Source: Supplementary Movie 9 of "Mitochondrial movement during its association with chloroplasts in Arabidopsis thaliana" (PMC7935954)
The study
The authors use confocal laser-scanning microscopy to track mitochondria in Arabidopsis mesophyll protoplasts and leaf cells, measuring distance, speed and changes of direction, with and without drugs that disrupt the cytoskeleton.

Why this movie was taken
It is the fixed-cell control for the tracking measurements. The plant expresses MTS-Citrine, a yellow fluorescent protein targeted to mitochondria, shown in green; chloroplasts are not shown. According to the Methods, leaves were fixed in paraformaldehyde and glutaraldehyde, dehydrated, embedded in LR White resin and cut into 1 µm sections, with sodium carbonate solution added for imaging; one figure legend instead calls the samples fixed protoplasts. No drug treatment is stated. Single panel, 120 frames, one every 0.25 s, with the clock at top right running from 0.00 to 29.75 s. Scale bar 10 µm.

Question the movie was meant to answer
In a fixed cell, how do the position, shape and brightness of the mitochondrial signals compare from frame to frame, and how much apparent movement, if any, would tracking register?

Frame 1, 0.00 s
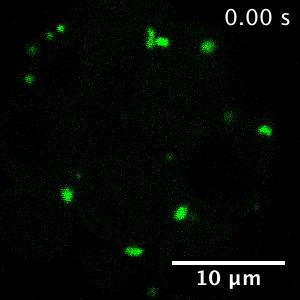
These are mitochondria of an Arabidopsis mesophyll cell, each marked by Citrine carried inside by a mitochondrial targeting sequence. In living mesophyll cells, chloroplasts and vacuole fill most of the volume and mitochondria sit mainly between them or at the cell surface (PMC9802074). There they travel along actin filaments driven by myosin, pausing or wiggling beside chloroplasts, with which they exchange metabolites during photorespiration. Aldehyde fixation crosslinks proteins and stops ATP-driven transport, so this cell asks how much displacement tracking registers when no organelle can travel.

About fifteen mitochondria are visible, from bodies 0.5 to 1 µm across to rods near 2 µm long, including a rod lying against a shorter, oval neighbour. Their shapes and discrete signal suggest that fixation kept the organelles and their matrix Citrine reasonably intact. The space between them is not empty: a very weak haze outlines packed rounded bodies about 5 to 9 µm wide, probably chloroplasts seen by autofluorescence, and a few darker hollows that may be vacuole. Most mitochondria lie at the edges and junctions of these bodies, as expected in thin cytoplasm, although neither compartment is labelled. The fainter mitochondria probably lie partly outside the optical plane or hold less Citrine; with fewer photons, their measured centres will be less certain. One frame cannot show immobility, so these positions serve as the reference.

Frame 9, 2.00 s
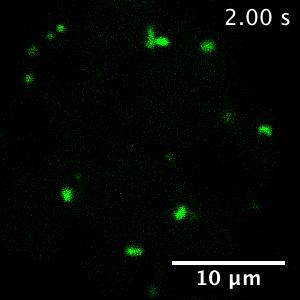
The mitochondria stay where fixation left them: over 2 s none travels, turns or separates from its neighbours, and the rod and the oval mitochondrion beside it keep the same contact and angle. In living plant cells, a mitochondrion on an actin track can cover a micrometre or more in this time, and even a paused one often wiggles. Here both directed transport and visible wiggling are missing, as expected if crosslinking, and resin if this is an embedded section, hold the organelles and their surroundings rigid.

What does change is the Citrine signal. It has already dropped by roughly 10% in these 2 s across many mitochondria together, most simply explained by photobleaching, while its grain and outline vary from frame to frame. The rod farthest from the contacting pair looks slightly pinched at 2.00 s, but its outline flickers this way between neighbouring frames, so this is not evidence of fission. The dimmest mitochondria change outline most, because few photons define them. Tracking would therefore register small back-and-forth shifts without real movement, about 0.02 µm per frame for bright mitochondria and 0.04 to 0.06 µm for the faintest.

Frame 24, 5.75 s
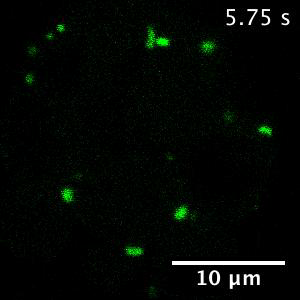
The mitochondria remain locked in place, and the longer wait makes the case stronger: a loosely held organelle would wander farther with time, yet after 5.75 s each still sits within about 0.1 µm of its earlier position, and the bright ones within about 0.05 µm. The faint mitochondria stay faint in the same places, and none enters or leaves the optical plane, so there is no sign of movement in depth either. The rod that looked pinched at 2.00 s is again continuous, which supports photon noise rather than fission. Citrine is now roughly 13% below its starting level, a loss shared by many mitochondria and therefore more likely photobleaching than anything happening in single organelles.

For tracking, this separates net displacement from apparent speed. A centre misplaced by only 0.02 µm between frames 0.25 s apart, as happens for the bright mitochondria, registers as 0.08 µm/s, and 0.05 µm for a faint one registers as 0.2 µm/s, with frequent reversals, although the mitochondrion goes nowhere. Short steps and direction changes in living cells therefore need to exceed this floor before they imply motor-driven motion or wiggling.

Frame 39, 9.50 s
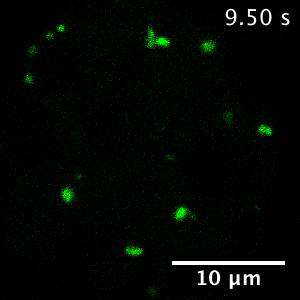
The mitochondria did not visibly move over these 3.75 s. The rod and its oval neighbour keep their contact and angle, and the widely spaced mitochondria around the cell keep their distances from one another. They also show no shared drift, so neither cytoplasmic flow nor slippage of the whole sample is carrying them. The mitochondrion at the cell's right-hand edge looks arched at 5.75 s and fuller at 9.50 s, but averaged over neighbouring frames it is the same short, curved body at both times. The curve is probably its fixed shape, and photon noise only hides or exaggerates it.

Citrine holds nearly steady in the bright mitochondria over this interval, after falling by about 15% since the start; the contacting rod and the faint mid-cell mitochondrion have lost somewhat more. If this is the resin section, the sodium carbonate probably helps make the signal visible at all: resin embedding can protonate and quench fluorescent proteins, and alkaline solution reactivates them (shown for GFP, PMC6992894). It does not prevent bleaching. Localisation error should grow slowly as photons are lost, so the small tracked steps will be set by how much Citrine remains.

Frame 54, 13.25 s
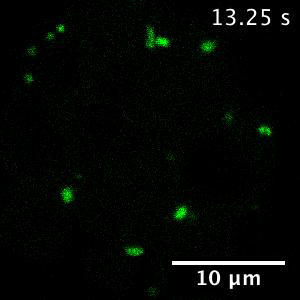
The mitochondria again did not visibly move, and their stillness now points to a rigid surrounding rather than just stalled motors. A 1 µm organelle left loose in fluid cytoplasm without ATP would still diffuse, probably by a few tenths of a micrometre over 13 s. Here even the small mitochondria strung along the cell's upper left edge keep their spacing to within about 0.1 µm.

The faint Citrine patch beside the bright oval mitochondrion in the lower part of the cell also stays at the same distance. It could be a separate organelle or an out-of-focus part of the same one; neither rotates or slides into focus.

Citrine is fading while position holds: the mitochondria together have lost roughly a fifth of their starting signal by 13.25 s, and the faint one near the middle of the cell about a third. The loss is spread over bright and faint organelles alike, as expected from photobleaching. For the faintest, tracking could lose the object or misplace its centre, an error that should not be read as an organelle leaving the plane.

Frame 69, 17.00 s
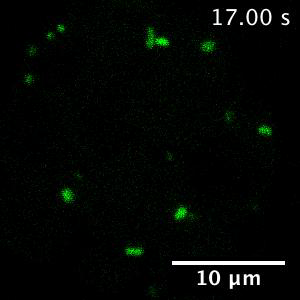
The mitochondria did not visibly move over these 3.75 s, and the stillness is shared by bright and faint, round and elongated organelles alike. In living mesophyll cells, travelling mitochondria commonly coexist with paused or wiggling ones; here there is no mobile subset, which fits a block on the whole cytoplasm rather than tethering of a few organelles, for example to chloroplasts.

The rod touching its oval neighbour remains the dimmer of the two. Fusion in a living cell would let matrix proteins mix, so the difference suggests separate matrices, although crosslinked Citrine could not redistribute anyway and focus may also contribute.

The faint mitochondrion near the cell's middle is still detectable at 17.00 s, its apparent centre within roughly 0.1 µm of before. Its flicker is photon noise on top of a real decline: Citrine across the cell is now down by more than a quarter from the start. The mitochondria lose light together without changing place, so fading alone has not produced any false travel.

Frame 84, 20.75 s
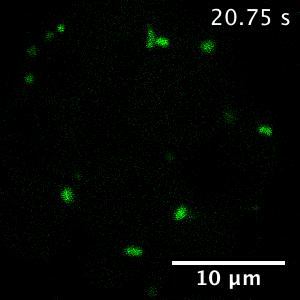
The mitochondria did not visibly move over these 3.75 s, and their long axes are held as firmly as their centres. A rod suspended in fluid would also tumble, yet the rod in the contacting pair and the one lowest in the cell keep their orientations to within a few degrees, so the fixed surroundings probably grip each organelle along its length. The contacting rod looks more tapered at 20.75 s, but it narrows toward its free end throughout and that faint end varies between neighbouring frames, so there is no evidence of a matrix tubule being drawn out.

The lowest rod's apparent centre differs by less than about 0.1 µm from 17.00 s, within the noise. Because such errors do not accumulate, even 0.1 µm over the full 20.75 s means net travel of only about 0.005 µm/s, although summed frame-to-frame steps give a much higher apparent speed. Citrine has fallen by about a third since the start, yet the faint mid-cell mitochondrion remains detectable.

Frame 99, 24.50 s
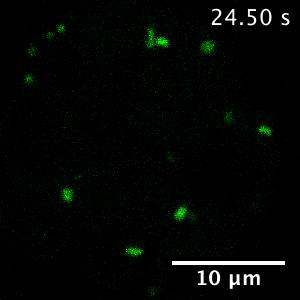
The mitochondria did not visibly move over these 3.75 s, and neither of the two apparent shape changes needs a biological cause. The rod in the contacting pair looks beaded at 24.50 s, as if constricted. In living plant cells, DRP3 dynamin-related GTPases narrow and divide mitochondria, but here the gap in Citrine is no larger than its frame-to-frame flicker, and the two ends do not separate.

The faint mitochondrion inward from the cell's right edge looks narrower and crisper than at 20.75 s, as if rising into focus. Its outline fluctuates throughout, however, and its centre shifts by only about 0.1 µm. A sample-wide focus change should also alter its neighbours, yet they keep their size and brightness.

Bright mitochondria repeat their positions more closely than faint ones, as expected when more photons define a centre. The tracking floor therefore probably depends on brightness, so living mitochondria are best compared with fixed ones of similar signal.

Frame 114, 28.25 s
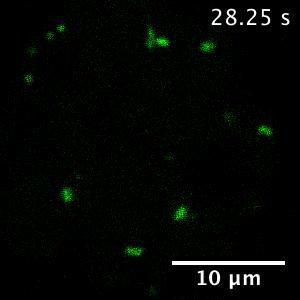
The mitochondria did not visibly move over these 3.75 s, and both apparent shape changes at 24.50 s have reversed. The contacting rod's Citrine is continuous again, which further weakens fission, and the faint mitochondrion inward from the right edge is again diffuse, so it had not risen into focus.

A very faint streak near the cell's lower right edge is a little clearer at 28.25 s, but weak signal flickers in and out at that same place. It is probably a mitochondrion mostly outside the optical plane, hovering at the detection limit rather than arriving. Tracking could misread such flicker as organelles entering and leaving, more so now that Citrine has lost nearly 40% of its starting signal.

A net shift within about 0.1 µm over 28.25 s means under 0.004 µm/s. Any thermal motion that survives fixation must lie below this limit too. Thermal motion continues in living cells, however, so movement above the floor there would be real but not necessarily actin-dependent; separating those needs the cytoskeletal drugs.

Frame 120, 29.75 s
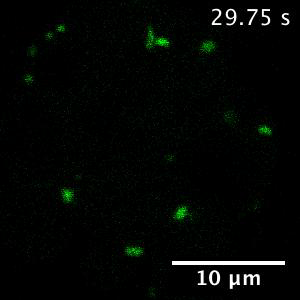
The mitochondria end the recording where they began, with no visible travel, turning, fusion or division over these last 1.5 s. The contacting pair keeps its junction, and the rod's faint end again varies only in grain. The faint Citrine patch beside the bright oval mitochondrion in the lower part of the cell looks closer to it at 29.75 s, but it fades and returns at that side in neighbouring frames, so this is not one organelle approaching or merging with another. The very faint streak near the lower right edge is still flickering at the detection limit, no weaker overall than at 28.25 s.

Citrine has lost about 40% of its starting signal but remains clearly detectable in the bright mitochondria. Tracking registers small steps that mostly reverse, with almost no net travel: about 0.02 µm per frame for bright mitochondria and two to three times that for the faintest. Net displacement over the whole recording stays below 0.1 µm, so any remaining thermal motion is smaller than that. This one cell illustrates the noise floor; setting a threshold for living cells would need many tracked mitochondria.

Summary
In living Arabidopsis mesophyll cells, mitochondria travel along actin by myosin and pause or wiggle beside chloroplasts. Aldehyde fixation crosslinks the motors, tracks and surrounding cytoplasm, so this cell shows what tracking records once transport has stopped. At 0.00 s about fifteen MTS-Citrine-labelled mitochondria, round to rod-shaped, lie at the cell edge and in the junctions between large, faintly hazy rounded bodies that are probably chloroplasts. By 2.00 s none had travelled or turned, and at 5.75, 17.00, 24.50 and 29.75 s they hold the same positions to within about 0.1 µm.

Outlines flickered. The rod touching an oval neighbour looked beaded at 24.50 s and continuous at 28.25 s, which fits photon noise rather than fission. Faint mitochondria varied most, and no organelle clearly entered or left the plane.

What did change is brightness. Citrine fell by about 10% in the first 2 s, about 15% by 9.50 s, more than a quarter by 17.00 s and about 40% by 29.75 s. Every measured mitochondrion lost signal, and so did the background haze, so photobleaching is the likely cause; a falling laser output could add to it.

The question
Position is answered clearly for this cell: 0.00 and 29.75 s show the same arrangement, and the intermediate frames show no drift. Shape is preserved, including the curve of the mitochondrion at the right edge and the taper of the contacting rod; only the noisy outlines fluctuate. Brightness flickers on top of a steady loss of about 40%.

Apparent movement is small but not zero. The centres of bright mitochondria step about 0.02 µm per frame, which reads as 0.07 to 0.08 µm/s; faint ones step 0.04 to 0.06 µm, or roughly 0.2 µm/s. About seven in ten successive steps reverse, and the spread does not grow with waiting time, the mark of localisation error rather than travel. Net displacement stays below 0.1 µm in 29.75 s, under 0.004 µm/s. Steps are about a fifth larger in the last third than in the first, as expected when photons are lost. These values depend on how the centre is found, and one cell cannot set a general threshold.

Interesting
First, the rod and its oval neighbour touch throughout. Fixation may have caught a tethered or fusing pair, or two mitochondria that merely overlap in projection; my confidence in a functional contact is low. Electron tomography would show whether their membranes meet, and photoconvertible matrix protein in living cells would show whether contents mix.

Second, four mitochondria follow the upper left edge, while a faint one sits near mid-cell where two of the probable chloroplasts meet a dark hollow that may be vacuole. In Arabidopsis mesophyll, mitochondria mostly lie between chloroplasts and vacuole or at the cell surface (PMC9802074), which fits both places. The arrangement is clear, but the identity of the unlabelled bodies is a guess. Chlorophyll fluorescence with a tonoplast marker would test it.

Third, Citrine brightness differs consistently among mitochondria. Focus or sectioning probably explains much of this, but import or matrix content could also differ, with low to moderate confidence. Serial sections or z-stacks with a second matrix marker would separate these.

